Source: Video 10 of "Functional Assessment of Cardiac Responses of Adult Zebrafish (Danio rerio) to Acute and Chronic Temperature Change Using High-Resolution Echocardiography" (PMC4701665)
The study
The authors use high-frequency ultrasound on living, anaesthetised adult zebrafish (low-dose MS-222 plus isoflurane), acclimated to 28°C or 18°C, and measure heart structure and function at both temperatures.

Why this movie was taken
It is one of the colour Doppler recordings used to visualise blood flow direction, so that the angle for pulsed-wave velocity measurements could be set in each fish. It shows a warm-acclimated fish at 28°C (from the caption; not printed in the frames); no genotype is given. Single panel, longitudinal axis plane, fish ventral side up with the transducer above. Grey is the B-mode tissue echo; colour appears only inside the yellow box. Red/yellow is flow toward the transducer (labelled ventricular inflow in the caption), blue/cyan is flow away (labelled ventricular outflow); colour bar ±57.7 mm/s. Depth ruler at right, 3 to 6 mm. Printed: 40 MHz, 1/8X playback, frame counter to 40; no clock, and the exact frame interval is not given.

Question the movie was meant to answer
Where, when and in which direction does blood flow in this plane of the heart?

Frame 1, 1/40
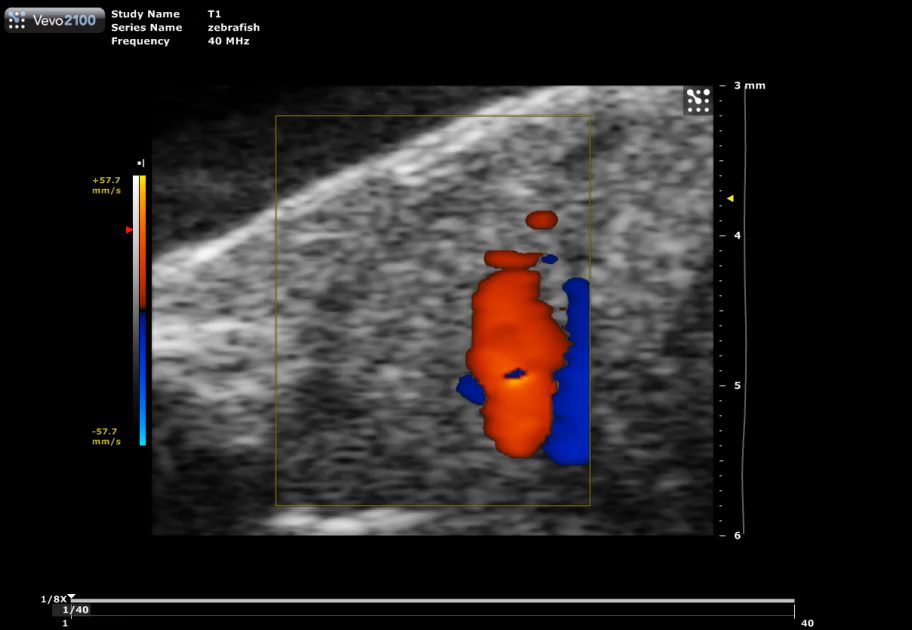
The adult zebrafish heart pumps in series: venous blood enters a thin-walled atrium, passes the atrioventricular valve into a muscular, trabeculated ventricle, and leaves through the bulbus arteriosus, an elastic chamber that smooths flow to the gills. The atrium lies largely dorsal to the ventricle, so in this ventral-up fish filling blood moves ventrally, toward the transducer, while ejected blood moves away from it. Doppler reports only motion along the beam, from moving blood cells; the recording should show how inflow and outflow alternate in a warm-acclimated heart at 28°C.

The ventricle is now filling, so this is diastole. An inflow stream runs through about 1.3 mm of depth, from roughly 5.5 to 4.1 mm. Its fastest blood, about 50 mm/s near 5 mm, probably marks acceleration through the valve opening, though the valve leaflets cannot be resolved. Just ventral to this peak sits a speck of weakly reversed sign. Blood exceeding 57.7 mm/s could alias there, but the speck is almost still and grades smoothly into forward flow on one side, so a small eddy or a leaflet is at least as plausible.

Slower blood moves away alongside, at the edge of the sampled region. With the ventricle filling, this is unlikely to be full ejection; residual bulbus flow, atrial movement or recirculation could explain it, and this frame cannot separate them.

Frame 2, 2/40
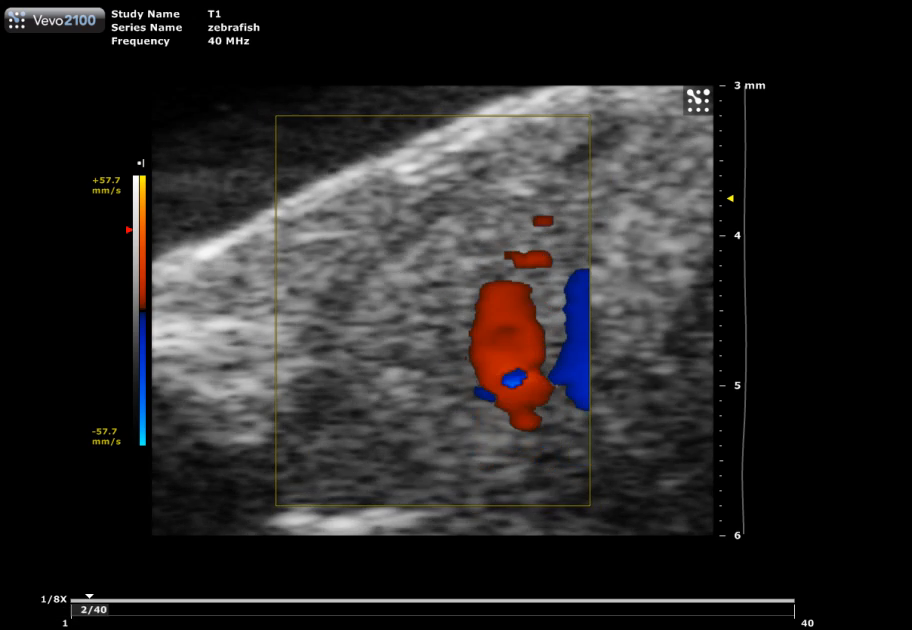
Ventricular filling is slowing. The inflow still runs toward the transducer, but its velocities have dropped by about half or more across most of the stream. Its dorsal end, on the presumed atrial side, has drawn back from about 5.5 to 5.3 mm, and its ventral end now trails into separate patches. The pressure difference driving blood from atrium to ventricle is probably falling as the ventricle fills. In zebrafish, atrial contraction supplies much of the filling (PMC5278526), so this could be its waning phase, though atrial wall motion cannot be resolved here.

Flow away from the transducer has shrunk too, mainly at its deep end, so ejection has not taken over. Its decline alongside inflow fits recirculation or fading bulbus flow.

The reversed-sign patch near 5 mm has grown and now carries about 20 to 35 mm/s, while the inflow around it has fallen mostly below 15 mm/s. Aliasing would require 80 mm/s or more next to such slow blood, so a small eddy or valve leaflet motion is now the better explanation, and its steady depth suits either.

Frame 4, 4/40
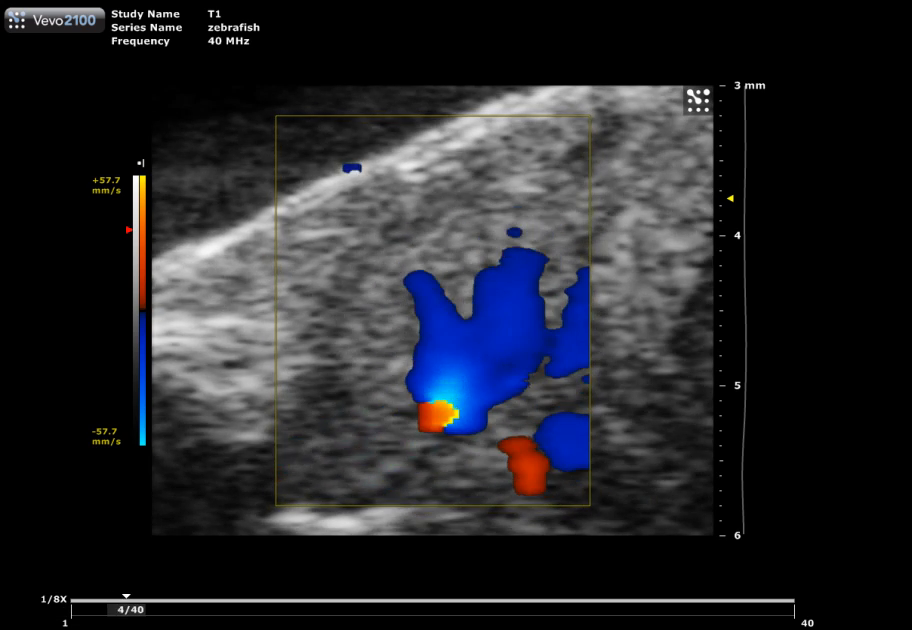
The ventricle has switched from filling to ejecting. Inflow died away almost completely before outflow began, a brief pause that fits isovolumic contraction: pressure rising with both valves shut, although very slow flow would go undetected. Blood now moves away from the transducer between about 4.1 and 5.3 mm, gathering from two limbs of the lumen and accelerating toward a narrow focus near 5.1 mm. There, velocity climbs to the scale limit and flips directly to the opposite extreme, so this is aliasing of fast outflow, not backflow. Contracting myocardium is probably driving blood through the ventriculo-bulbar outlet, which lies roughly 0.5 mm to the side of the earlier inflow peak, as expected for separate inlet and outlet valves.

The flow at the sampled edge persisted while inflow stopped, so my recirculation explanation now looks unlikely; a neighbouring chamber or vessel fits better. Deeper opposing streams border the position of the atrium in a labelled recording of the same view. The one moving away was already there during the pause; the one moving toward the transducer appears with ejection and is probably atrial filling, although the chamber wall is not resolved here.

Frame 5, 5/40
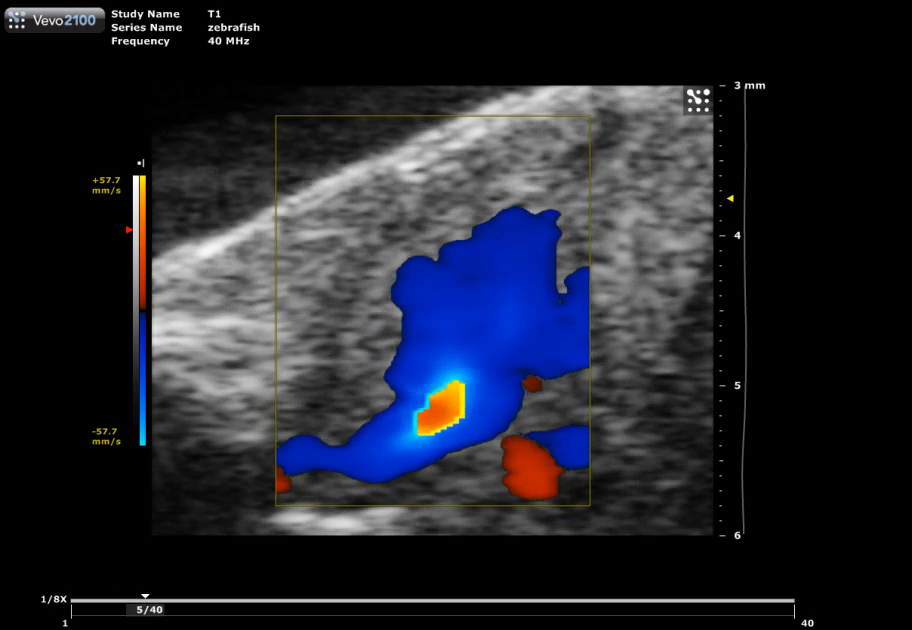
The ventricle is now in full ejection, and blood has carried past the outlet into what is probably the bulbus arteriosus. Flow away from the transducer fills a broad area beginning near 3.8 mm, so more of the trabeculated lumen is emptying at once. It funnels through the fast focus at about 5.0 to 5.3 mm, then continues as a newly detected, tapering stream near 5.5 mm to the far edge of the sampled region. The aliased core is now ringed by near-limit outflow, which strengthens the case for a jet through the outlet. Beyond it the measured velocity falls, as expected if the compliant bulbus widens to take up the stroke, but the stream also turns across the beam, so Doppler underestimates its speed.

The flow at the opposite edge has merged with the ventricular stream, so my neighbouring-vessel reading is weakened; it may be another part of the ventricular lumen. The deeper flow toward the transducer has grown by roughly two-fifths in area while the ventricle empties, which fits the atrium refilling during ventricular systole.

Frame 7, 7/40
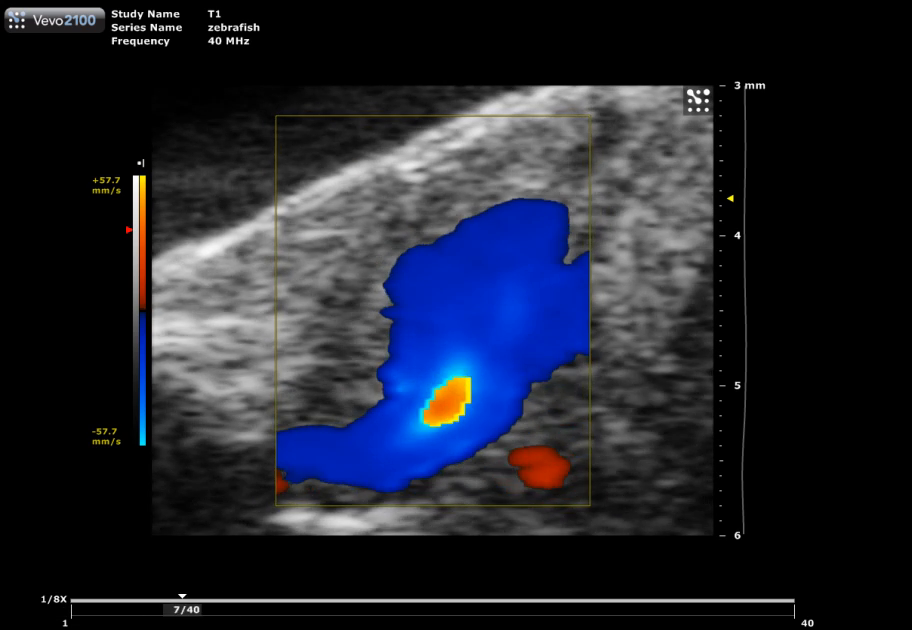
The ventricle is still ejecting, but the outlet jet has probably just passed its peak while flow spreads through the chambers on either side. Once aliased, faster outflow wraps further from the scale limit. The core near 5.1 mm has shrunk slightly and shifted back toward that limit, so its true speed is probably easing, though it still exceeds 57.7 mm/s along the beam.

Beyond the outlet, the stream into the presumed bulbus has roughly doubled in width at its former neck. This fits an elastic bulbus distending as it stores part of the stroke, or more of its cross-section moving fast enough to detect; its wall is not resolved. Detected ventricular flow has also widened, although an ejecting ventricle should shrink, so this area maps moving blood rather than chamber size. The edge flow has joined it more fully, favouring one continuous lumen.

The deeper flow toward the transducer has shrunk by about a third but continues, while its opposing neighbour has almost vanished. Atrial filling that is fastest early in ventricular systole would do this, though flow turning across the beam or leaving the plane could also reduce it.

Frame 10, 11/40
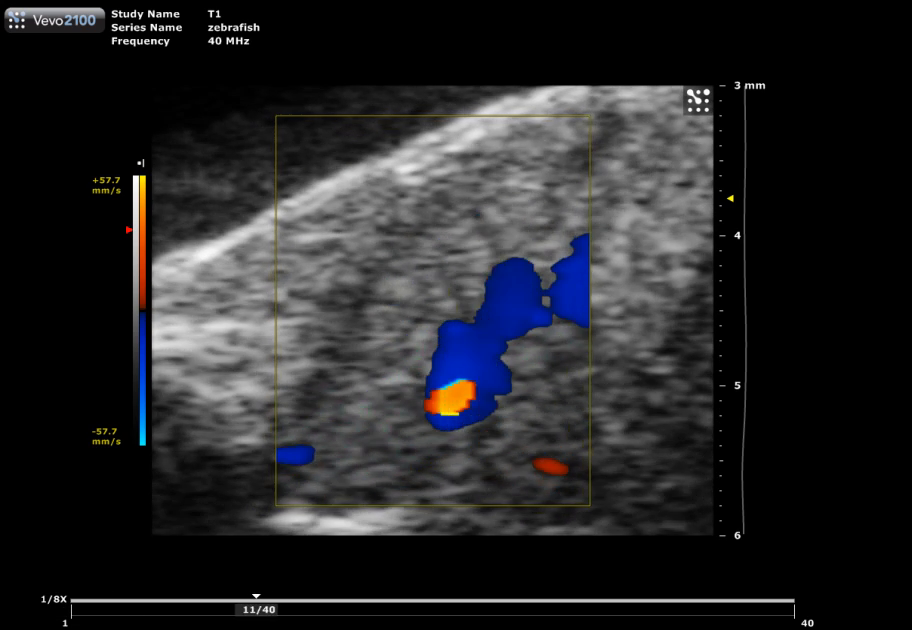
The ventricle is finishing ejection, and its outlet valve is probably closing. The jet eased first while broad outflow persisted: its aliased core shrank toward the scale limit, supporting my reading that the peak had passed. Outflow then collapsed, leaving a slow strand from about 4.1 to 5.3 mm and a patch at the sampled edge. The falling drive probably reflects relaxing myocardium as ventricular pressure drops below bulbar pressure.

The reversed-sign patch near 5.1 mm has grown again, about fourfold in area, to roughly 48 mm/s toward the ventricle, but it now borders mostly slow outflow and grades to low velocity on one side. Aliasing would require the jet to have sped up again while the rest of the outflow collapsed. Brief backflow or leaflets swinging toward the ventricle fit better, although thin near-limit rims leave aliasing possible.

The bulbar stream has shrunk to a remnant at the far edge. The bulbus may still be recoiling and feeding the gills, with flow too slow or too transverse to detect. No filling stream has appeared, so the atrioventricular valve has probably not yet opened.

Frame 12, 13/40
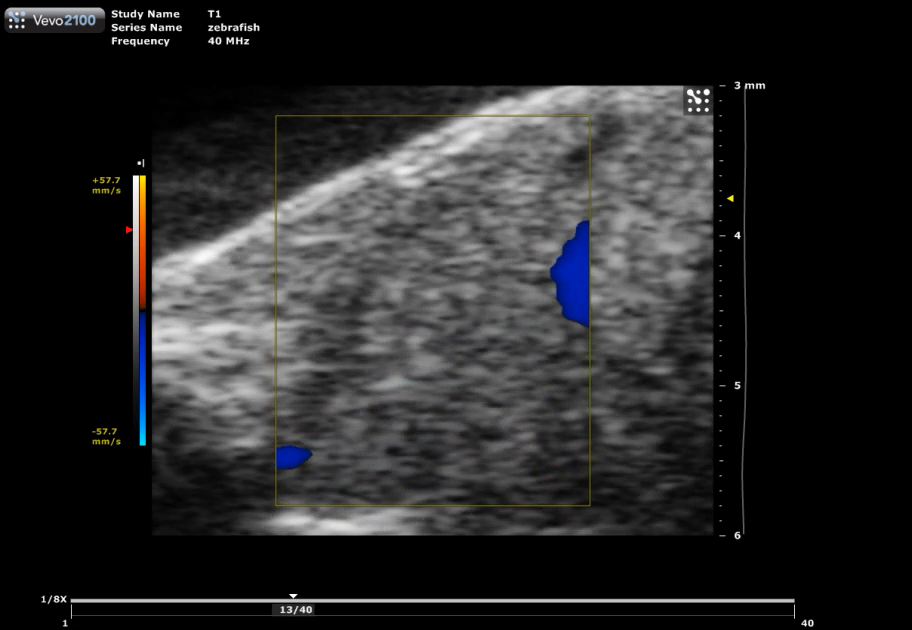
The ventricle has stopped moving detectable blood, so ejection is over and filling has not begun. The slow outflow strand broke up abruptly and then vanished, leaving no flow along either the former inlet or outlet path. This fits isovolumic relaxation, with both valves probably shut while the myocardium relaxes, or a quiet early diastole in which flow is too slow to detect until the atrium contracts. The reversed-sign patch near 5.1 mm has gone too, so there is no sustained leak back through the outlet; its brevity suits valve closure, but fading aliased outflow would have vanished as well.

The remnant near 5.5 mm persists, which could be the recoiling bulbus still passing blood toward the gills. Slow flow at the opposite edge, from about 3.9 to 4.6 mm, also continues without ejection. That reverses my preference for one continuous ventricular lumen: a neighbouring vessel or chamber, or slow wall motion, now fits better. The deep flow toward the transducer has disappeared, giving no evidence here of atrial filling.

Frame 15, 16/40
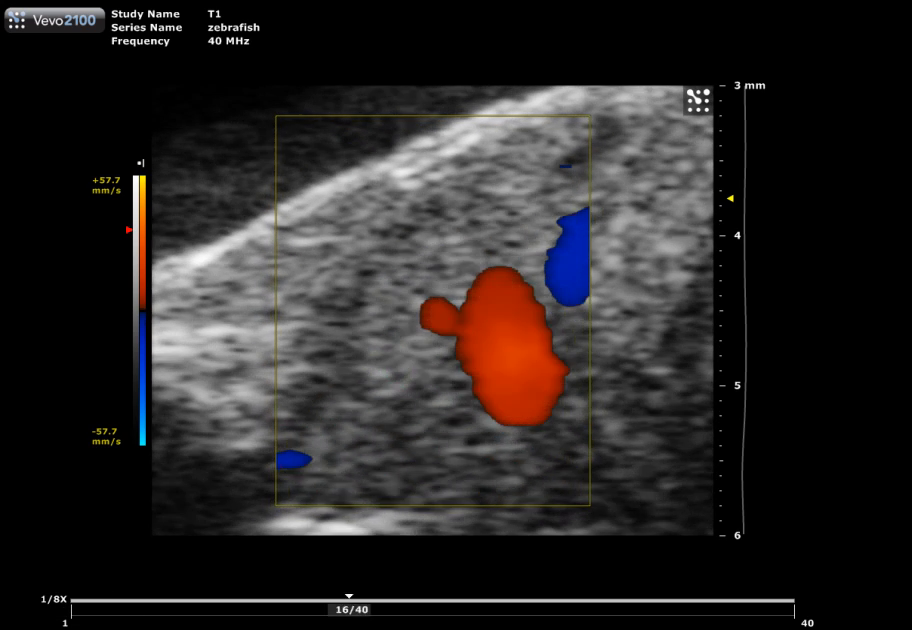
The ventricle has started to refill, so the atrioventricular valve has almost certainly opened. The quiet interval lasted a little longer, then inflow appeared abruptly as a separate stream and quickly widened and lengthened. It now runs toward the transducer from about 5.3 to 4.2 mm, overlapping the depths of the earlier inflow. Its growth is mainly lateral and dorsal, toward the presumed atrium, probably because more blood there has passed the detection threshold. A small side branch near 4.5 mm has joined it and may be blood entering the trabeculated lumen.

The fastest blood, near 4.8 mm, is only around mid-scale, without the earlier near-limit velocities. That fits early filling as the relaxed ventricle falls below atrial pressure, but the start of atrial contraction is also possible; a second, faster surge would separate them.

The presumed bulbar remnant barely changes. The sampled-edge flow keeps a similar speed but has crept about 0.1 mm ventrally, a drift that began in the pause before inflow. A neighbouring vessel shifted as the ventricle relaxes and swells, or slow tissue motion, would fit this better than blood in the filling stream.

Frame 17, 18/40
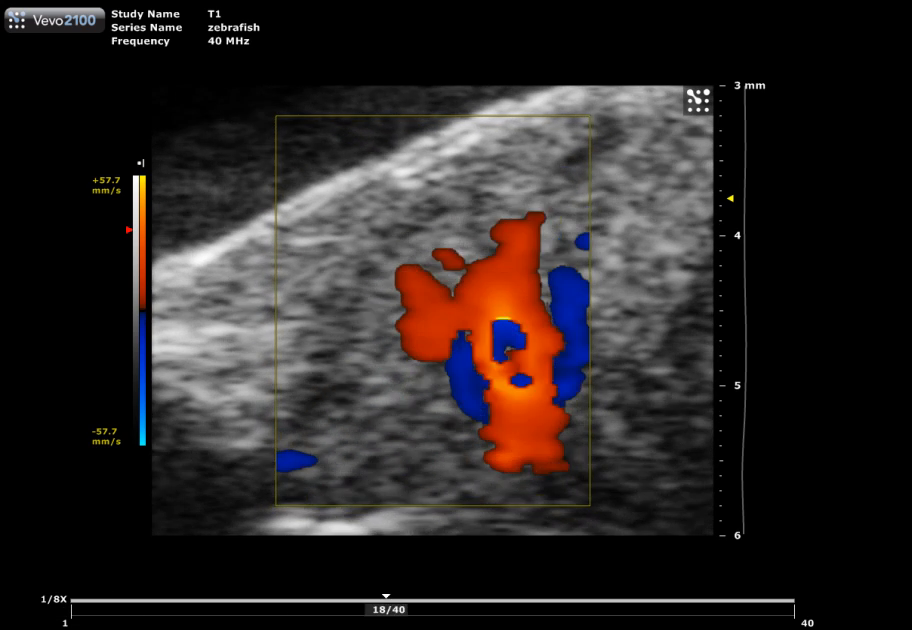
The atrium is now probably contracting and driving a second, stronger phase of ventricular filling. Inflow first lengthened dorsally with little acceleration, then abruptly sped up, now spanning about 3.9 to 5.6 mm with near-limit velocities around 4.6 to 5.0 mm. This is the faster surge I proposed as a test. It favours early passive filling merging into an atrial kick, although atrial wall motion remains unresolved. The side branch has broadened too, so blood is probably spreading into more of the trabeculated lumen.

Two reversed-sign patches within the fastest inflow could be aliasing, but neither shows a near-limit reversed rim, so eddies or valve leaflets remain possible. Slower opposing flow now flanks both sides of the inflow, as paired recirculation or displaced wall would. The edge flow has lengthened and shifted deeper with the surge, so I was premature in separating it from filling. The pattern resembles clock 1, but there the side branch was absent and inflow was about to fade, so clock 1 was probably later in this phase and the cycle is somewhat longer than 17 frames. The presumed bulbar remnant is unchanged, so ejection has not begun.

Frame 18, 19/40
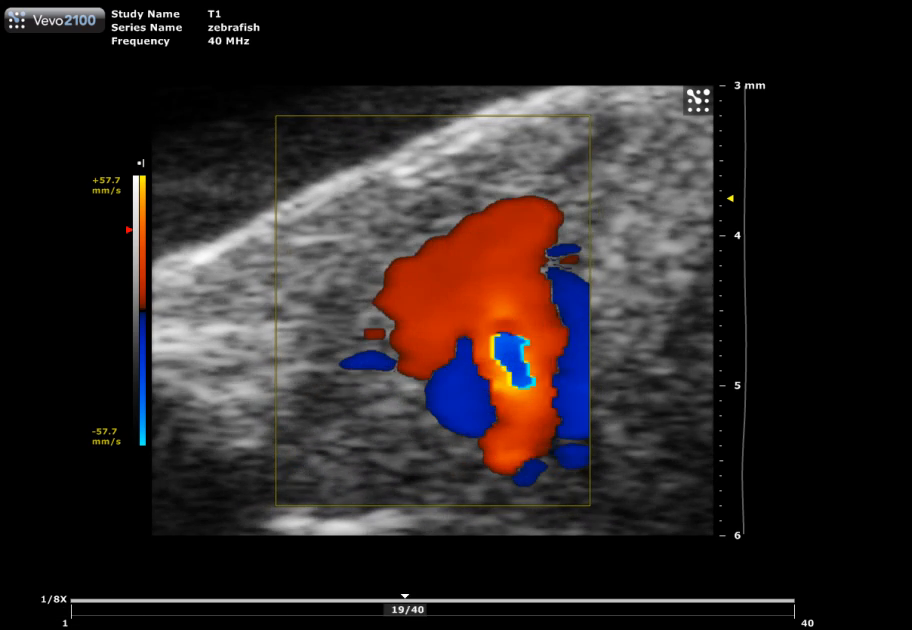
The ventricle is now filling at its fastest yet, as the presumed atrial contraction drives a narrow jet through the valve region and blood spreads into the lumen beyond. The two reversed-sign patches have fused into one elongated core, at about 4.65 to 5.0 mm, now bordered by near-limit velocities of both signs. That resolves my doubt at clock 18 in favour of aliasing, with inflow exceeding 57.7 mm/s along the beam.

Ventral to this jet, the side branch and main stream have merged into a broad, slower fan reaching about 3.75 mm. Blood is probably decelerating as it enters the trabeculated ventricle, although the expanding myocardium could add some slow signal.

Slow opposing flow has enlarged on both sides of the jet, strengthening its link to filling; recirculation and displaced walls both remain possible. The side nearer the outlet may include blood turning toward it, but shows no ejection jet. The presumed bulbar remnant has vanished, so run-off may have fallen below detection.

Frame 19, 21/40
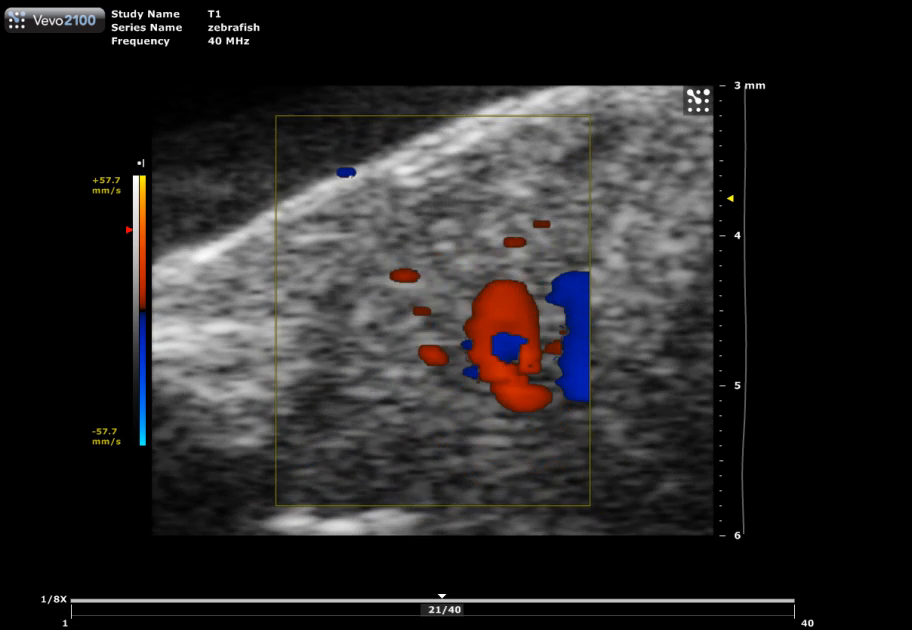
The atrial push is ending and the ventricle is almost full, so inflow has collapsed within two frames. The broad fan in the ventricular lumen has broken into slow scattered remnants, probably blood still drifting among the trabeculae. What remains of the inflow stream spans only about 4.3 to 5.15 mm, at low to middling velocities. The large opposing flow on its outlet side has nearly vanished with the jet, supporting recirculation or wall motion tied to filling.

A reversed-sign patch persists at 4.65 to 4.8 mm but is now slow, about 5 mm/s, and has lost its near-limit borders. Aliasing, convincing at clock 19, no longer explains it: atrioventricular leaflets swinging shut, a small eddy or brief backflow fit better. A reversed patch also outlasted the fast inflow at clock 2, but it lay about 0.2 mm deeper and moved faster, so both beats show reversal near the inlet at end-filling without showing that it is the same structure.

The edge flow shortens but survives, so filling cannot be its only source. Ejection has not begun. The match to clocks 2 to 4 lengthens my cycle estimate to roughly 18 to 19 frames.

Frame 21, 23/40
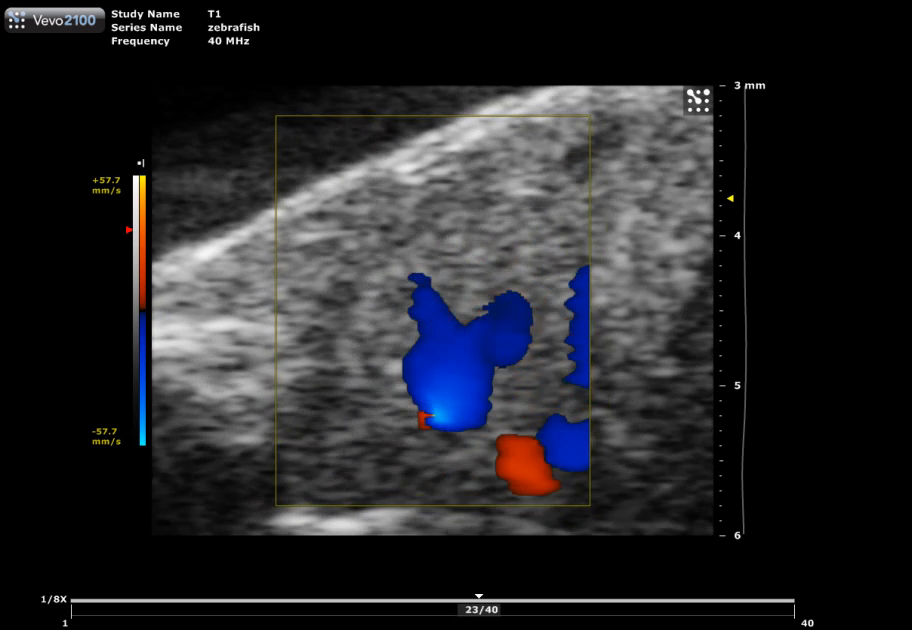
The ventricle has begun its second ejection, completing the switch from filling to pumping. Inflow dwindled to a slow remnant around the reversed-sign patch, both vanished, and outflow appeared abruptly between about 4.25 and 5.3 mm. Any isovolumic contraction was therefore very short at this frame rate.

The contracting myocardium is probably again driving blood from two limbs of the lumen to the ventriculo-bulbar outlet. Velocity rises to the scale limit near 5.2 mm, with only a tiny aliased flip, so the jet is just building. One limb occupies the former inflow region, but outflow does not continue dorsally along that path. This gives no sign of a leak into the atrium and fits a closed atrioventricular valve.

The deep opposing streams have returned too. Their recurrence with ejection makes chance noise unlikely; atrial refilling as the atrium relaxes, or tissue displacement, fits better. Part of the flow away appeared before ejection, so the jet alone cannot cause it. The match to clock 4 refines the cycle to about 19 frames.

